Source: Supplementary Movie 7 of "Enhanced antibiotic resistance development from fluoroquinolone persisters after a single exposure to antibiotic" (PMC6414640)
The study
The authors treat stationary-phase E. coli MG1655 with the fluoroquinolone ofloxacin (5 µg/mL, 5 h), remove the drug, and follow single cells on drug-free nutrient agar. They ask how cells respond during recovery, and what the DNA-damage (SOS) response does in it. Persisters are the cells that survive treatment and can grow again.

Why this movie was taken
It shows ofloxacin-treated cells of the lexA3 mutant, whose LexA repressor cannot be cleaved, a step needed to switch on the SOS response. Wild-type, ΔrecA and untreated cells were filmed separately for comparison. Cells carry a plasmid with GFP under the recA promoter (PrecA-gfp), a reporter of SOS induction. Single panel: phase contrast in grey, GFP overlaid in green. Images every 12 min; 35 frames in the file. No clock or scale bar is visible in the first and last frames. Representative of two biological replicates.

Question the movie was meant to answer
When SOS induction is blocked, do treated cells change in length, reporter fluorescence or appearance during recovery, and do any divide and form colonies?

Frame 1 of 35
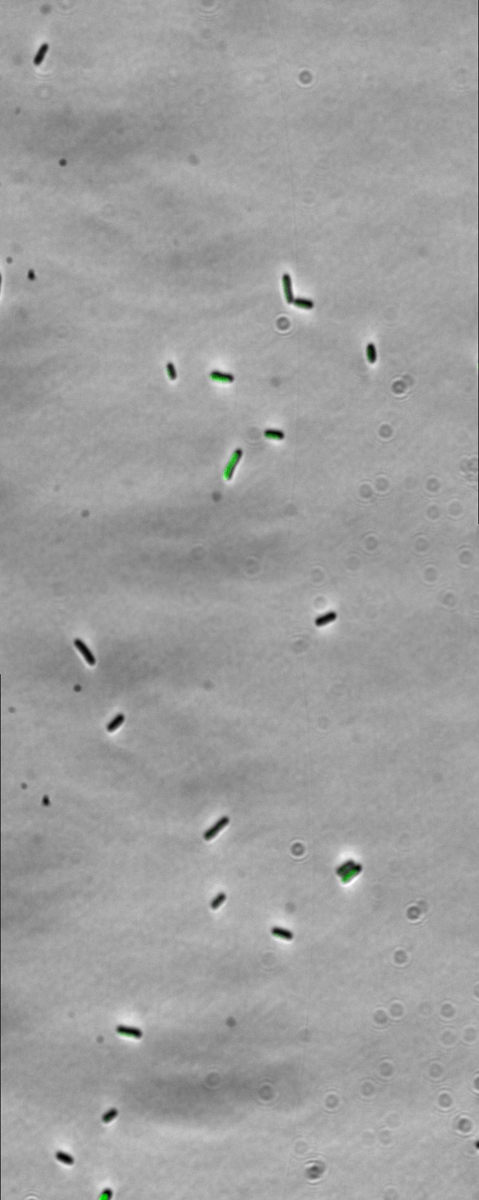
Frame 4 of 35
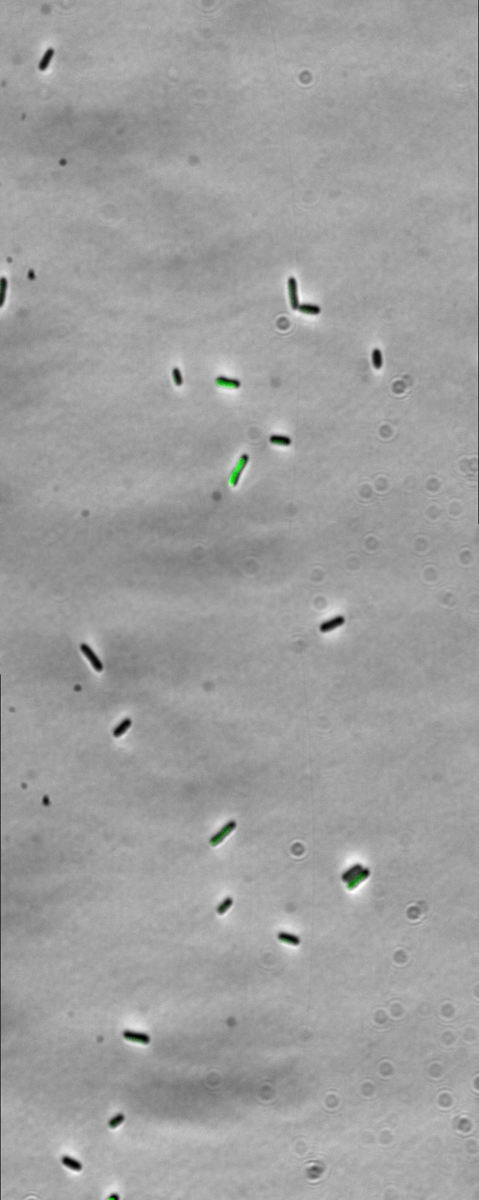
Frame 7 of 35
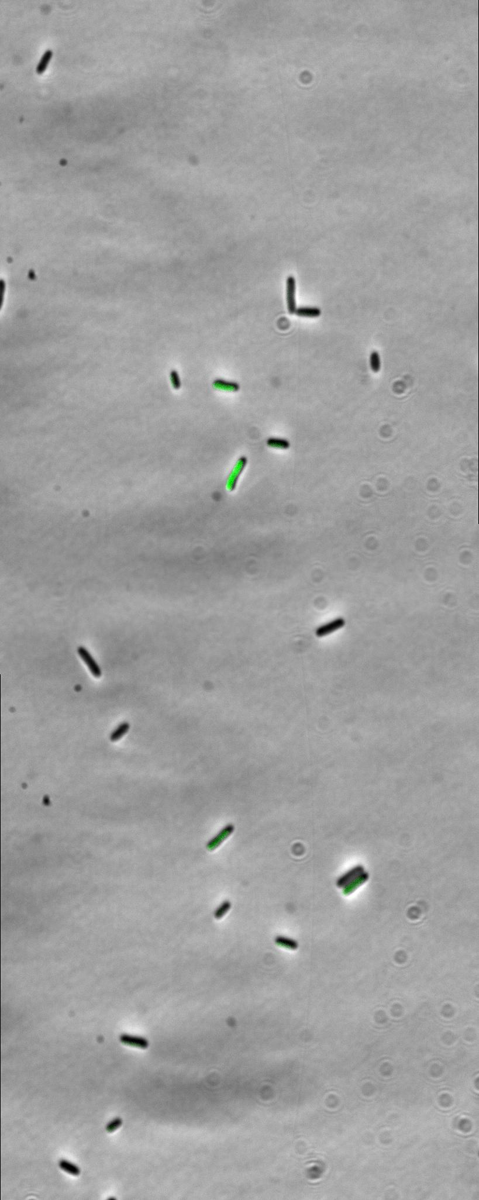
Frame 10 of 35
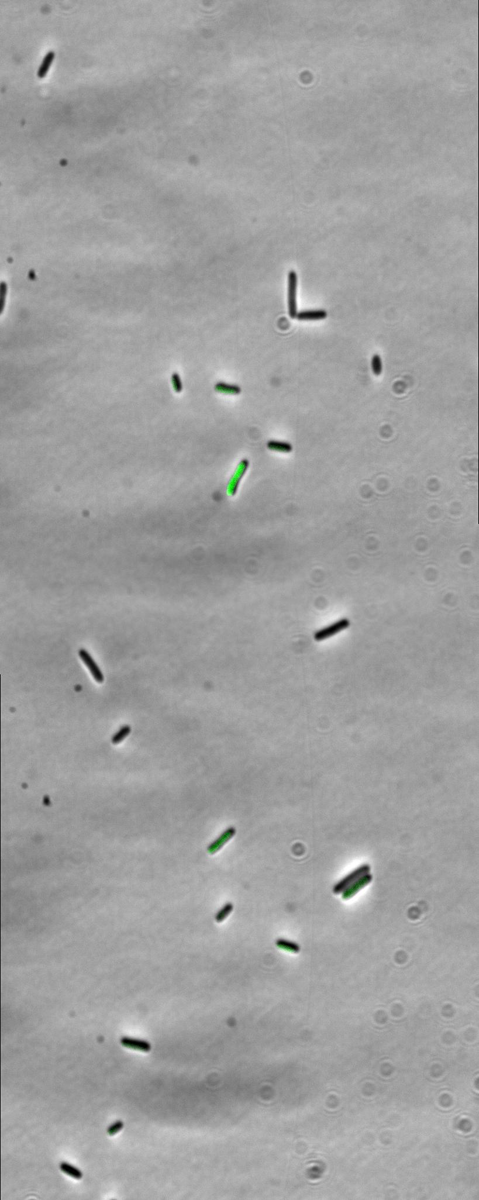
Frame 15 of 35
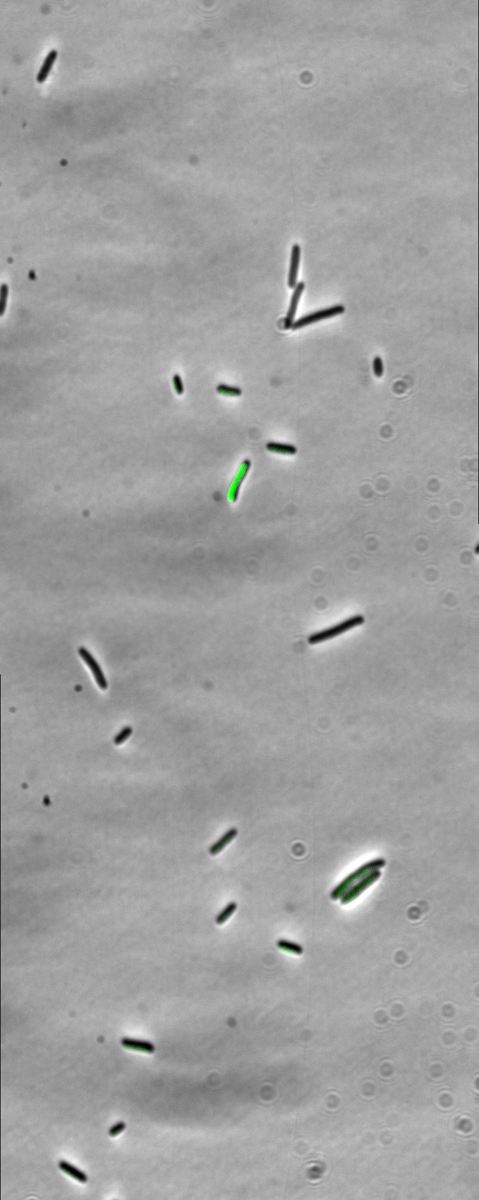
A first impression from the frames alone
Adjacent non-growing cells change reporter in opposite directions, so at least one is probably not inert. Seen: the horizontal rod starts clearly fluorescent and fades to almost nothing by about frames 19-22 while keeping its size and density. The upright rod beside it stays faint, then brightens from about frame 20 to the end with little growth. Opposite trends in neighbours argue against bleaching or lamp drift as the sole cause. Inference: the upright rod probably still makes or matures protein hours into recovery, while the other loses GFP by turnover or slow leak without dilution. This weakens the summary's idea that non-growers may all be inert and points to a possible viable-but-not-growing state.

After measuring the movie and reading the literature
One cell slowly grows, its neighbour shuts down
Two neighbouring antibiotic-damaged bacteria end with opposite reporter trends, but the one that brightens is slowly elongating by about 40%, while the other brightens briefly, stops elongating at about one hour and then fades.

Nothing in the movie tests membrane integrity, translation or survival, so viability stays open. What is seen is a pair of short lexA3 cells, side by side after ofloxacin, ending with opposite reporter signals. The upright rod's displayed GFP rises roughly tenfold, mostly after frame 20; the horizontal rod's falls to nothing by frame 23. Other cells brighten while it fades, sharpness is steady and no green appears outside cells, so lamp or focus drift is not the cause.

The premise that both are non-growers fails. The upright rod elongates about 41% at every threshold tried, while two reference cells stay flat or shrink slightly. The horizontal rod first doubles its GFP to frame 6 and lengthens about 10% to frame 8; then growth stops and GFP halves within two frames. The same order appears in 4 of 4 lexA3 cells that elongated by at least 7% and then lost GFP: half is gone 2-6 frames after peak length. ΔrecA gives 4 of 4. So the neighbours probably differ in when they stopped growing.

All 6 of 14 lexA3 cells that end brighter grew at least 17%; none of 3 within 5% did, nor 3 in ΔrecA or 7 in wild-type. Much speaks against a general rule. Two lexA3 growers stay almost dark, the ΔrecA correlation is not significant, one wild-type cell fades without stopping growth, and one wild-type cell brightens while its length is unchanged within error. Three lexA3 non-growers is a small sample, and two further movies gave one non-grower each. Brightening without growth is therefore rare here, not excluded.

A ΔrecA non-grower fades with a half-life near 245 minutes, against 60-80 here; that argues against bleaching alone, but scaling differs and the display floor exaggerates fading. Phase evidence for leakage in the horizontal rod is weak.

Continued protein synthesis in the upright rod is a reasonable inference made ordinary by its growth, and need not mean SOS induction, since recA fusions have basal, heterogeneous expression even in a recA-defective strain. The source paper already says wild-type fluorescence usually drops when growth ceases; its lexA3 plot is scaled so these changes vanish. The nearest paper, PMC8764555, reports ofloxacin-treated cells that make GFP with intact membranes without proliferating, and GFP decline in intact cells. What remains is a small tracked example in lexA3, without known fate. Low interest.

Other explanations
1. Non-growing but translating (VBNC-like) upright rod: about 5%; it elongates 41%. The wider idea is not excluded: 1 static wild-type cell brightens, against 0 of 13 cells ending within ±5% in three movies.
2. How the horizontal rod loses GFP (untested): slow leak or death, about 55% (half lost soon after growth stops; cells (215,827) and (232,463) lose GFP along with phase density; but this rod's own density evidence is weak); degradation inside an intact cell, about 25% (PMC8764555 reports GFP loss in propidium-iodide-negative cells); photobleaching without new synthesis, about 20% as main cause (a ΔrecA non-grower fades with half-life about 245 min, a check, but contrast scaling differs).
3. Focus, lamp or channel-shift artefact for both: under 5%.
4. Only maturation of old GFP in the upright rod: about 5%; the rise continues to about frame 32 (over 6 h), too long for normal maturation (established knowledge).
5. lexA3 reversion or true SOS induction: cannot be tested here.

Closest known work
PMC6414640 (source, opened): same course in wild-type, fluorescence falling when growth ceases; does not describe this pair.
PMC8764555 (nearest, opened): after ofloxacin about 3.3% of the initial wild-type population make new IPTG-induced GFP with intact membranes, whereas about 0.13% proliferate; authors presume VBNC. Also GFP decline in propidium-iodide-negative cells. Differs: wild-type and Δlon, flow cytometry, not tracked lexA3 cells. Left as new: only tracked single-cell examples in lexA3.
PMC9927147 (passages opened): ciprofloxacin outcomes include lysis, membrane disruption, intact VBNC-like and persister cells; no SOS reporter.
PMC2994835 (passages opened): recA-gfp has basal, heterogeneous expression, also in a recA-defective strain; no antibiotic recovery, not lexA3.

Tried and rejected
Focus drift, lamp drift, display noise and threshold choice were tested and rejected as causes. A density-loss event in the horizontal rod was sought in non-green pixels and is not convincing. A general rule that growth predicts brightness was tested and narrowed: dark growers exist and ΔrecA shows no significant correlation. Movie 2 gave no tracks at first and one non-grower on retry; untreated lexA3 also gave one. A check failed on a missing module; a check returned no output.

